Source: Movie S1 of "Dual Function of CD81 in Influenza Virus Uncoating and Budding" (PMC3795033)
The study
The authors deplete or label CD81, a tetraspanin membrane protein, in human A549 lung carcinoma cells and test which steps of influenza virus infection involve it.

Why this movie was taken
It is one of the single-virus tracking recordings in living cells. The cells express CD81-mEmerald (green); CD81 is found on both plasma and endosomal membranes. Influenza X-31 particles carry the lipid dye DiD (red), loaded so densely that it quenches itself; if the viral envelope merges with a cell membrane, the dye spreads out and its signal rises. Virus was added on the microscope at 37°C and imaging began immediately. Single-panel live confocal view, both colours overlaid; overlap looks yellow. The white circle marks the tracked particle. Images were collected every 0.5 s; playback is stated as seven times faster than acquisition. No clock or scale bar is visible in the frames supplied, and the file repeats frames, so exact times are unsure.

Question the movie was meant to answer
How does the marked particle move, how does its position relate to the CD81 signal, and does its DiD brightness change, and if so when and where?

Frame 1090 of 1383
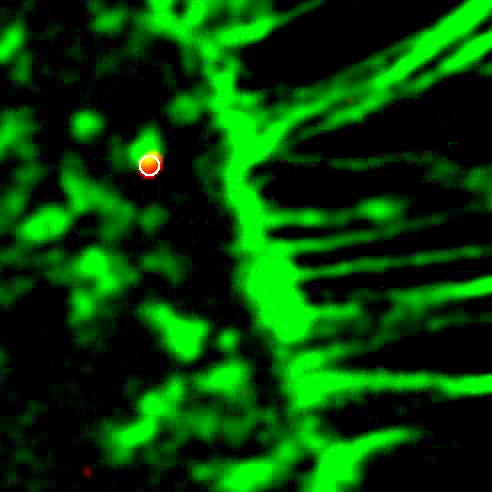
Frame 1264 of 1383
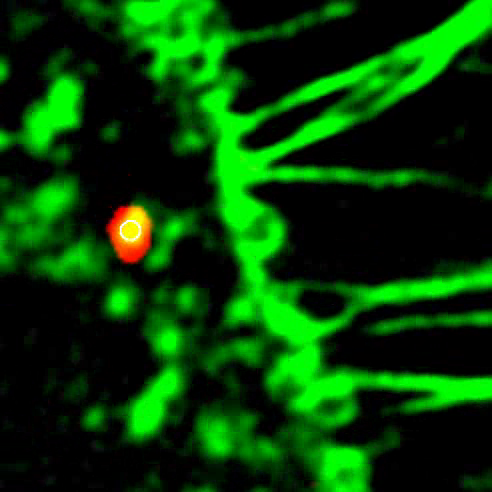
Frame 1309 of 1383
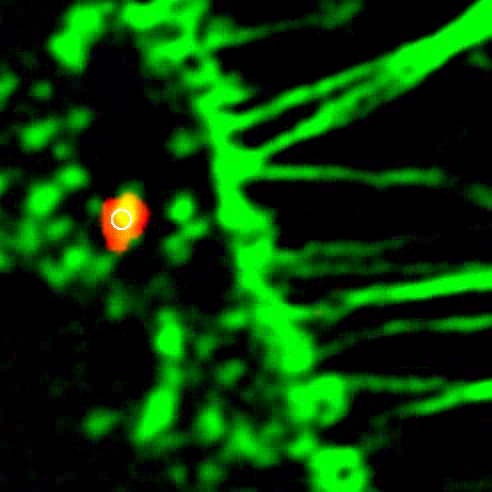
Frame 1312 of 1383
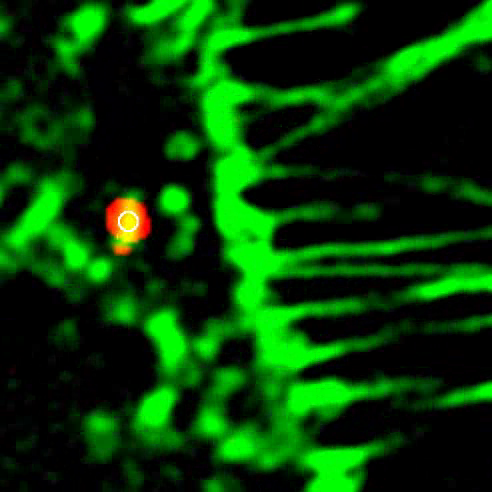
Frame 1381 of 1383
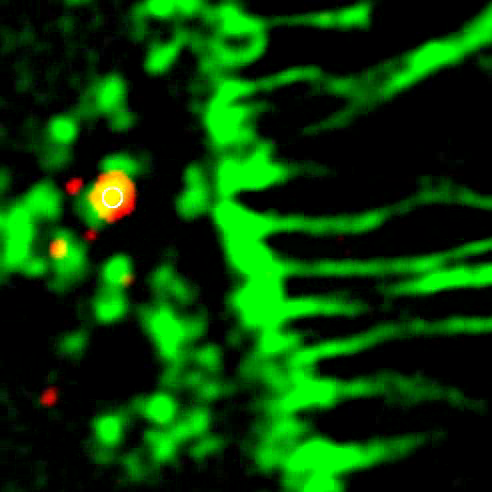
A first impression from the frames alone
Dye-bearing tubules and flecks, some CD81-poor, appear after fusion and may show lipid sorting away from CD81. Frames: the sampled post-surge frames up to 1309 show no clear satellites. At 1341 the patch has a pointed corner and a separate fleck lies toward the border. At 1381 several flecks surround it: some lack obvious CD81 overlap, while others lie on CD81 bodies. The notes follow one tubule tip that becomes a fleck (1342-1351). Established: endosomes sort lipids and proteins into tubules. Inference: released viral-envelope dye may leave in CD81-poor tubules while CD81 stays in the vacuolar part, with some dye reaching other CD81 endosomes. Unrelated viruses may explain some flecks, especially the isolated deep one.

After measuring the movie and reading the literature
Virus dye breaks into smaller bodies after fusion
In two of two filmed influenza fusions, small dye-bearing bodies gathered around the bright patch after the virus merged with an endosome, which looks like ordinary endosome remodelling; these pictures cannot show that lipid is being sorted away from CD81.

An influenza particle whose envelope is packed with self-quenched dye brightens when it merges with an endosome. The first reader saw small dye-bearing spots around the bright patch late in this movie and suggested that viral lipid was leaving in tubules without CD81. The test that idea needs, an unclipped CD81-to-dye ratio, cannot be run on this file, and the nearest available test came out against it.

The spots themselves are real. In 30 sampled frames after the surge no separate red object lies near the patch; afterwards one is present in 50-100% of frames per block or window, against 7% on average before fusion. One pre-fusion block reached 70%, probably because of an unrelated spot near the border. Buds are attached from 1303-1309, earlier than claimed. Three bud-then-body sequences are visible, one over several frames: corner at 1342, spike by 1348, free body at 1351, back at the patch by 1366. Onset is not timed, because the movie jumps between 1309 and 1312. In the last frames red spots increase across the field as well, so some are probably other carriers.

The companion movie, of fusion in a CD81-negative endosome, repeats the behaviour more clearly, making 2 of 2 events. Its particle has practically no neighbours before fusion (36 blocks) and 60-100% occupancy in 9 of 10 later blocks. It grows a thin tail, sheds a lobe and is followed by a chain of bodies, while surrounding dye area rises from zero to about 1,000 pixels. The simplest reading is that the dye now marks the endosome's own membrane, which buds and divides. What is seen is shape, proximity and order; continuity, fission and machinery are untested.

Sorting away from CD81 is not supported. Nine of 20 near-fleck measurements have almost no green, but 15 of 20 are at or above the median of positions equally far from the patch. Red is clipped in 37-52% of patch pixels, and the plotted signal rose more than tenfold at fusion. A fleck with the parent's own ratio could look just as red. Other flecks sit on CD81 bodies.

The passages read in the paper do not mention the flecks, yet Figure 3 shows them at 574 s and 454 s and plots late drops in the tracked signal. Loss of dye to daughter bodies may contribute to the second movie's drop; that is inference. Flavivirus dye is known to stay punctate and then disperse into endosomal membranes, and dengue-carrying endosomes split. What remains new is a visible influenza example in two events.

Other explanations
1. CD81-poor tubules sort lipid from CD81 (about 10%). For: 9 of 20 near-fleck measurements have almost no green. Against: 15 of 20 are at or above the local median green. Red is clipped in 37-52% of patch pixels, so the parent's ratio is unknown. The published trace rises from a few hundred to about 4,000-6,000 units although the unfused virus already displays at median red 249, so a fleck could saturate red with a small share of the parent's dye and, at the parent's own ratio, show near-background green. The patch's red rim is itself green-poor (rim mean 24-112). S2 flecks arise with a CD81-negative parent.
2. Other dye-carrying endosomes or viruses arriving (about 20% as the main cause in S1; likely for some flecks). For: far red objects rise to 1.67 per frame in 1347-1383 and near-to-far density there is only 7.7; the deep spot is isolated; the first S2 body (1081-1096) has no clear origin. Against: 3 bud-then-body sequences in S1, and the S2 sequence at 1237-1258.
3. Display or timing artefact (about 5%): clipping exaggerates size and angular shape, and the 1312 splice can make the onset look sudden. It cannot make separate moving bodies. The channels were imaged simultaneously with 0.5 s exposure, so channel lag is excluded, but motion blur is not.

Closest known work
Nearest opened: PMC3764215: single flavivirus particles with R18; after dequenching the dye stays punctate for 251±97 s, then decays with a half-time of 94±64 s, ascribed to dye spreading into endosomal membranes. Same: post-fusion envelope dye is held, then dispersed. Left as new: influenza DiD seen as discrete buds and bodies around the fusion endosome in two events.
PMC2592694 (opened): dengue-carrying endosomes split, leaving a Rab5 body behind. Same: a virus-carrying endosome divides. Differs: follows Rab proteins, not envelope dye.
PMC3974867 (opened): influenza vDiD dequenching in A549 cells with a viral protein label; no fleck shedding in passages read.
PMC3024281 (opened): retrovirus-endosome fusion with DiD; no dye tubules in passages read.
PMC7948492 (title and abstract only): tubular recycling endosomes, the general process.

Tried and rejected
CD81:DiD ratio per fleck against patch: not measurable, red is clipped. Green against same-distance positions: came out against CD81 depletion, 15 of 20 at or above the median. Near-to-far density: strong in 1312-1346 (38) but ordinary in 1347-1383 (7.7). Onset after fusion: not measurable across the 1312 splice. Dye conservation in S1: not measurable for clipping. Threshold sweep 60/100/160: pattern kept, with some lower S2 blocks at 160. A search for lipid-tail sorting returned no usable paper.

